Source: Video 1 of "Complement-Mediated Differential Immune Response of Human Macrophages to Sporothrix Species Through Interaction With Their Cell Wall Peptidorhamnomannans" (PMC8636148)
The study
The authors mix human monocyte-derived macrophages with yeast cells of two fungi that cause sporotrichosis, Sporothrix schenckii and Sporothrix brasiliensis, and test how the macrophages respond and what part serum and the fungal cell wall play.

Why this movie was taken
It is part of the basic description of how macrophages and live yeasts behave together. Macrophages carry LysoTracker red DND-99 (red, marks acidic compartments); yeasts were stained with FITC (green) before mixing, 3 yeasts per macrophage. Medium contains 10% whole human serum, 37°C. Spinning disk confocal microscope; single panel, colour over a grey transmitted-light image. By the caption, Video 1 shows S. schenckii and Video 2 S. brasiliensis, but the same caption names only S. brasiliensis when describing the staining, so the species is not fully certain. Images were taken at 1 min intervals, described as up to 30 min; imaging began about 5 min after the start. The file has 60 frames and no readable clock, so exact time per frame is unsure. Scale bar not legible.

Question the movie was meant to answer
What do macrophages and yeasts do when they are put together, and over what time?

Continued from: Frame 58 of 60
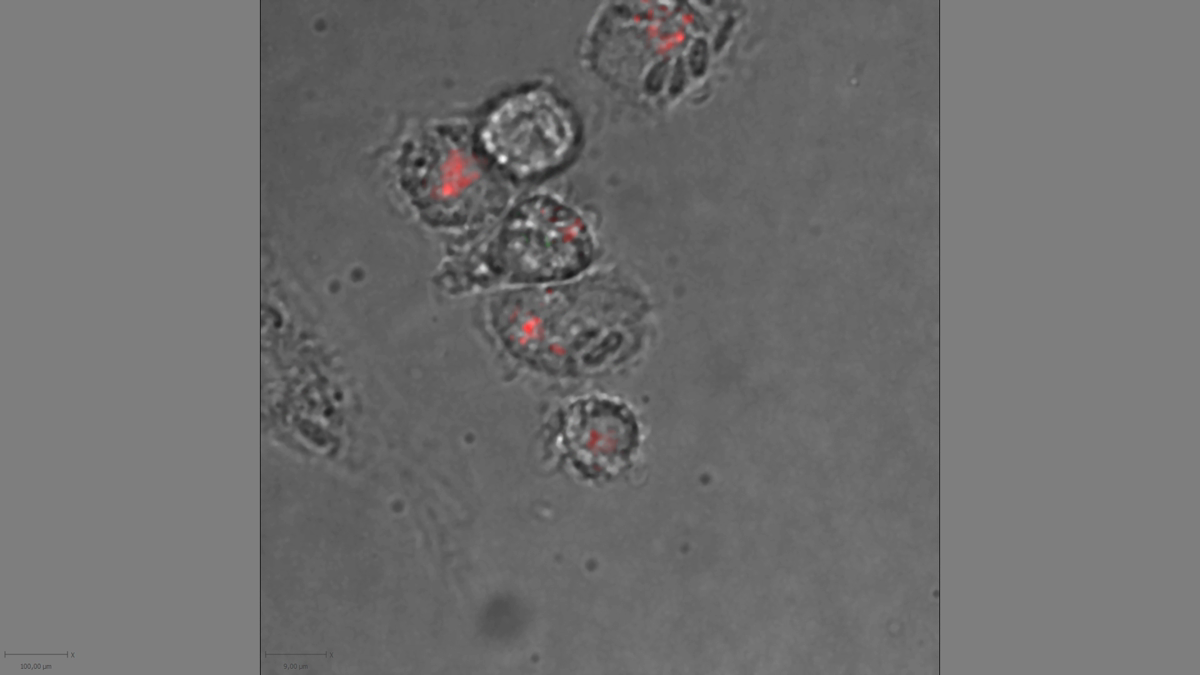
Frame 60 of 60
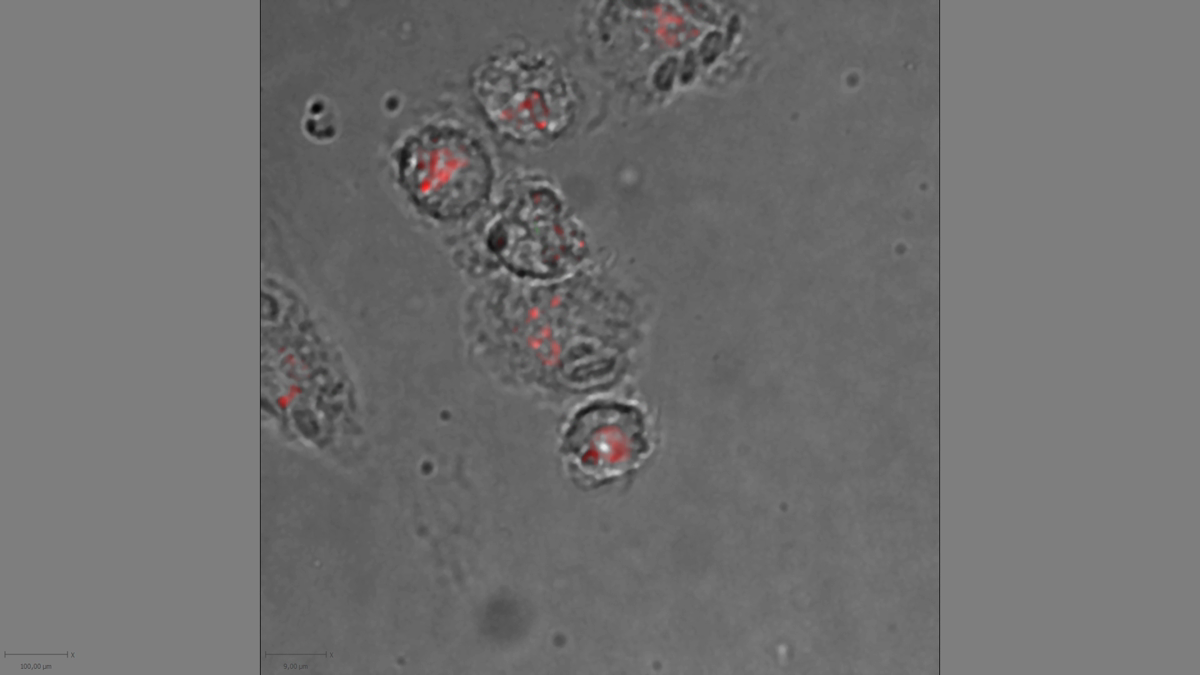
The macrophages end the movie loaded and motile, with their acidic compartments still reshuffling. The central cell flattened and spread until it touched the small macrophage again. Its LysoTracker cluster broke into a string of small spots, probably as lysosomes moved apart, while its two yeasts kept sharp outlines and no ring. The upper macrophage's yeasts likewise lie at its edge, away from most acidic patches.

In the lower-left macrophage the tail shortened, and the dark round body at its margin persists, LysoTracker rimming it at frame 59, perhaps a yeast seen end-on in an acidified phagosome. A speck of FITC remains. In the small macrophage, LysoTracker curves around and then covers a refractile centre, which again suggests acidified cargo.

The round newcomer now shows clear LysoTracker strands outlining an oval, yeast-sized space, so it probably carries acidified cargo, and its earlier dimness reflected focus or rounding. The flat newcomer's body is still in view.

Overall, capture took one or two frame intervals per yeast and came early, while free yeasts lasted; acidification was slower and uneven, and killing is not shown.

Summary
Human macrophages search for yeasts, engulf them by local membrane protrusion, then bring acidic compartments toward the cargo. In other work, a human monocytic line appeared to take up S. schenckii yeast cells through complement receptors (PMC8308788); this movie does not show which receptors act. Times are frame numbers; one frame is about a minute if the stated interval holds, but 60 frames do not fit 30 min, so this is unsure.

At frame 1, about 5 min after mixing, uptake was already under way. Through about frame 17, macrophages crawled and ruffled onto passive yeasts and usually took each in within one or two frames, several cells taking more than one. LysoTracker cupped an older catch at frame 2, outlined elongated, yeast-like bodies by frames 6–7, and formed a ring around a probable yeast vacuole in the upper-left macrophage from frame 12, nearly complete by frames 14–16. After frame 16 no free yeast was visible in the field, and I saw no clear uptake after that last capture. Loaded cells kept crawling, spreading and contracting, while lysosomes gathered and dispersed beside their cargo. Acidification stayed uneven: some yeasts seemed lined by LysoTracker, whereas the central cell's pair never gained a ring and kept sharp outlines to frame 60.

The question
Partly answered. Macrophages find yeasts, engulf them quickly and keep moving with their load. Frames 1–17 show this clearly, especially contact becoming uptake at frames 5–6, 9–13 and 15–17. Acidic compartments approach later and unequally: frames 7, 14–18, 25 and 27 give the best evidence of lining, while frames 43 and 60 show yeasts beside LysoTracker without rings. Loss of FITC is a poor guide to acid here: the lower-left macrophage's labelled pair fell to under a tenth of its frame 30 signal by frame 34, then recovered to about three-quarters by frame 42, probably through focus and cargo rotation. Phagosome fusion and timing therefore remain uncertain. The movie shows no killing or digestion, and no clear yeast escape. The slender yeasts differ from the rounder ones in Video 2 and in the S. brasiliensis Video 3, which fits S. schenckii but does not prove it. With a few cells and uncertain frame timing, it cannot give rates for the population.

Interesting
The central macrophage held one yeast from frame 3 and a second from frame 11 without a lasting acidic ring. The assay can show rings: in Video 2 one macrophage surrounds several yeasts with strong LysoTracker rings by frames 36–40. These phagosomes may mature slowly, or the yeasts may resist maturation, as live but not heat-killed Candida glabrata does in human macrophages (PMC4006850). I am fairly sure of the missing ring, unsure of the cause. Live and heat-killed yeasts could be compared using LAMP1 and a ratiometric pH dye, in full z-stacks.

Clear uptake stopped once the last visible free yeast was taken, at frames 16–17. Local depletion is the simplest reason; saturation is not tested, since loaded cells went on catching yeasts while any remained. I am fairly sure of the pause. Adding fresh, differently labelled yeasts would separate the two.

The upper macrophage packed at least five probable yeasts together, with LysoTracker between several at frame 43; by frame 60 some fanned along its edge, away from most acidic compartments. The cytoskeleton may move phagosomes and lysosomes separately, though cell flattening or focus could contribute. I am fairly sure of the separation, unsure of the mechanism. Imaging labelled microtubules and phagosome membranes, with and without nocodazole, would test it.

